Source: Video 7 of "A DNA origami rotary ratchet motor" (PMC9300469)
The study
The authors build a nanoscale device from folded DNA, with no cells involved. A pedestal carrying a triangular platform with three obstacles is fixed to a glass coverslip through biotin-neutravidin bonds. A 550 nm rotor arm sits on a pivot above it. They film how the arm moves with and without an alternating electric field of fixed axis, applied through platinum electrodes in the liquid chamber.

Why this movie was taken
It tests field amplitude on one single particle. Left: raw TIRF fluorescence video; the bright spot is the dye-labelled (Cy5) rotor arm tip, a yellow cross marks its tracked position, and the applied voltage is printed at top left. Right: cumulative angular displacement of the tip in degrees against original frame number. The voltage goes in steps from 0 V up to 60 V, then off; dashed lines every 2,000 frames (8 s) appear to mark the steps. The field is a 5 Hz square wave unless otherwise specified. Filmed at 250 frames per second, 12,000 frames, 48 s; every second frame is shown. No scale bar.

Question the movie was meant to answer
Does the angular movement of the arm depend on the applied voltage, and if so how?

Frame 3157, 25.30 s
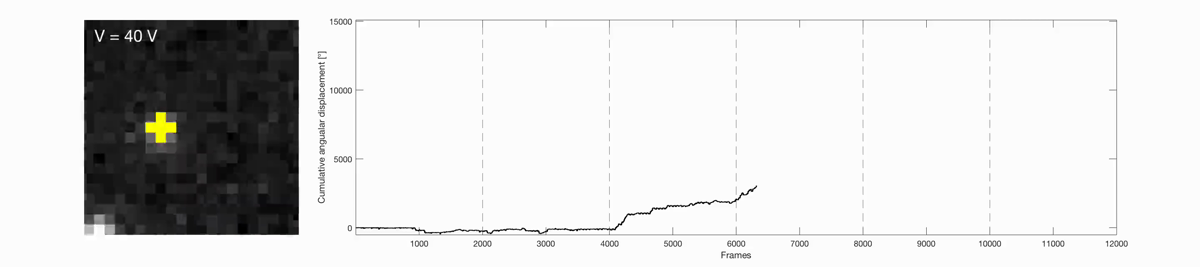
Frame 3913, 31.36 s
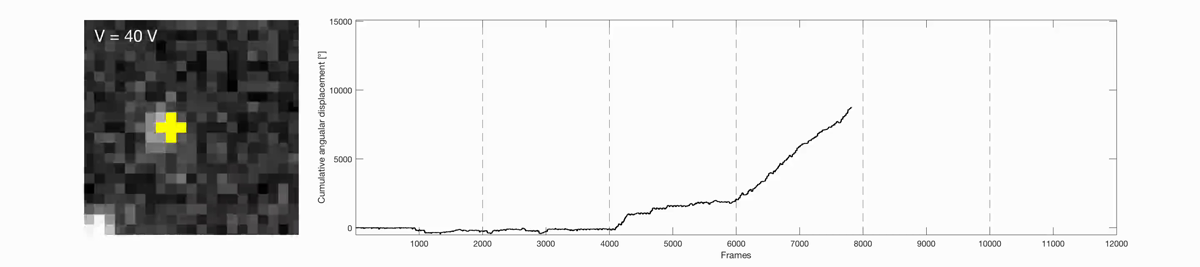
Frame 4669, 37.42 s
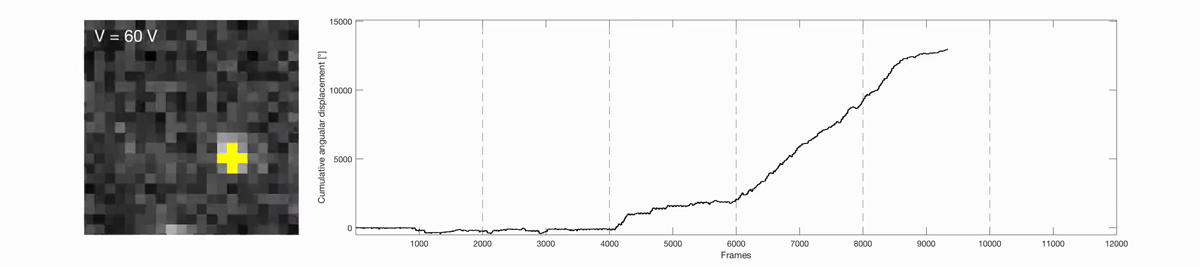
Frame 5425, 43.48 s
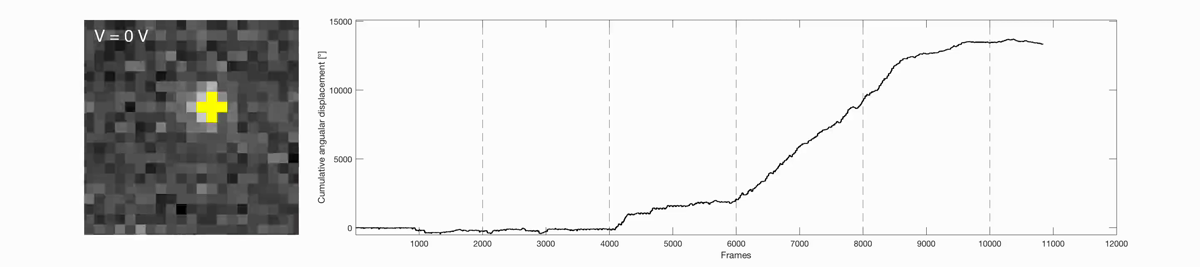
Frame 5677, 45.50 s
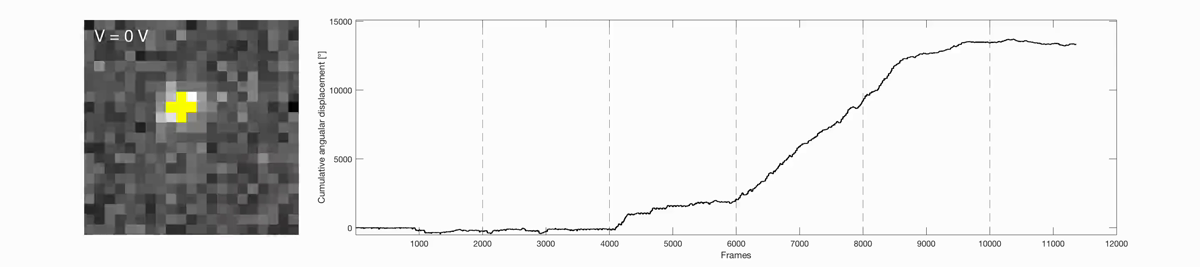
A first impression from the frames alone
Net rotation fades under constant 60 V while the arm keeps swinging between opposite sides. Seen: the trace climbs steeply until about 34.4 s, bends over, and gains only about 1,400° more by 38.6 s, although the tip still appears on opposite sides of its path at the 5 Hz pace. A lost field or a stuck arm should shrink the swings. Inference: rectification fails, not actuation. The torque may carry the arm over barriers in both directions, or an obstacle, the pivot or the base alignment may have changed. A purely voltage-set optimum should act from the start of the step, so the mid-step onset suggests a change of state in the device or chamber. Caveat: the trace looks smoother after the bend than at 40 V, so missed half-swings must be excluded.

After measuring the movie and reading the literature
DNA rotor keeps swinging but stops advancing
In one DNA rotor, partway through an unchanged 60 V drive, the arm kept swinging fully from side to side while its plotted net rotation fell to about a fifth to a third; whether turns were truly lost or only miscounted could not be decided from the frames available.

Whether this arm really stopped making turns cannot be decided here: only 2.5 frames per field cycle were decoded, so the direction of each cycle is untested.

The arm is pulled back and forth along one axis. It gains a turn only if it goes out by one side of its circle and returns by the other. If it returns the way it came, it swings as hard and gains nothing. The first reader proposed that this began partway through the 60 V step.

What is seen, in one particle: the plotted gain is about 0.5 turns per cycle at 40 V, 0.68 in the first 2.5 s at 60 V, then 0.14-0.21. I re-found the tip in the raw pixels, matching the authors' crosses within a median 6 degrees. Through frame 9200 its two resting places stay 153-166 degrees apart, and the drive period is unchanged. The arm was neither stuck nor unpowered at the bend. Swinging ends near frame 9790, about 0.8 s before the printed end of the step.

At one sampled phase the tip was at the right-hand rest in 0 of 13 samples up to frame 8680 and in 9 of 10 from 8780. This test was chosen after seeing the data. It is not a clean switch: at another phase the old pause persists to frame 8940, and the slope partly recovers later while the new timing remains.

Other measurements speak against idling. After the bend, tips caught in mid-crossing lie at the top on the way right (8 top, 0 bottom of 24) and at the bottom on the way left (0 top, 3 bottom of 20), as in full turns. The dye is fading, and fits are missing in 9 of 25 right-side against 3 of 23 left-side samples. Undercounting is a serious rival (35%), although the slope fell while 15 of 15 sampled frames were localised. Plot smoothness does not help, because Video 8 shows the plots suppress the 5 Hz swing.

I put real idle cycles at 55%, of which about half or more would be ordinary pausing: 2 of 3 other experimental movies nearly stall under constant drive, and Video 6 recovers.

The paper plots the bend in Fig. 3f, averages over it and does not discuss it. PMC11066961 describes idle cycles and weaker rectification at excessive voltage. What remains is a caution about one particle's 60 V average. Decoding every frame and counting turns cycle by cycle would decide.

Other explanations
1. Turns undercounted because the dye fades and crossings are fast: about 35%. For: the full-turn-like mid-crossings above; falling tip score; fits missing in 9 of 25 right-side against 3 of 23 left-side samples; faint bottom crossings at 9600 and 9700 carried no cross. A gap across a near-180-degree crossing can be unwrapped the wrong way (inference). Against: 15 of 15 sampled frames at 8600-8900 are localised although the slope is already low; but that is 1 frame in 20.
2. Field weakened or ended at the bend: under 5%; swing and period persist to about 9780. The last 200 frames of the step are probably undriven.
3. Immediate voltage optimum acting from the step start, alone: about 5%. The first 620 frames at 60 V averaged 0.68 turns/cycle against 0.45-0.53 at 40 V, but 8000-8300 alone was 170 deg/cycle, like 40 V, so this rests on about 300 frames.

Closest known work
PMC11066961 (opened): a related DNA origami rotor in a fixed-axis field. Same: speed peaks and then drops at excessive amplitude, explained by a landscape that becomes almost symmetric; about 39% idle cycles inferred at 150 V. Differs: a steady dependence on voltage, not an onset inside a constant step on one particle. PMC9300469 (source, opened): plots the bend, reports the amplitude optimum and stochastic steps with and against the bias. PMC13721745 (search abstract only): photobleaching limits origami-rotor tracking time. Left as new: only the mid-step onset in one particle, which is plotted but undiscussed, and the note that it lowers that particle's 60 V average.

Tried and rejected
Cycle-by-cycle +1/0/-1 classification: not possible at 2.5 samples per cycle.
Smooth trace as proof of missed half-swings: suggested by a check, rejected by Video 8, where tip oscillations of 35-75 deg leave only 2-9 deg in the plot and the cross-to-trace mismatch is similar. The plotted curves appear smoothed, so smoothness separates nothing.
The rendering simulation failed its full-turn control, which fell off the axes; not used. The first 5 Hz amplitude test is inconclusive for the same smoothing reason.
A check was a script error, rerun as a check. Video 11, a simulation, was opened but not measured.
Own earlier reading narrowed: I had said the pause near 75 deg is lost at the bend; it is lost at one sampled phase only, and pauses remain at another until 8940.

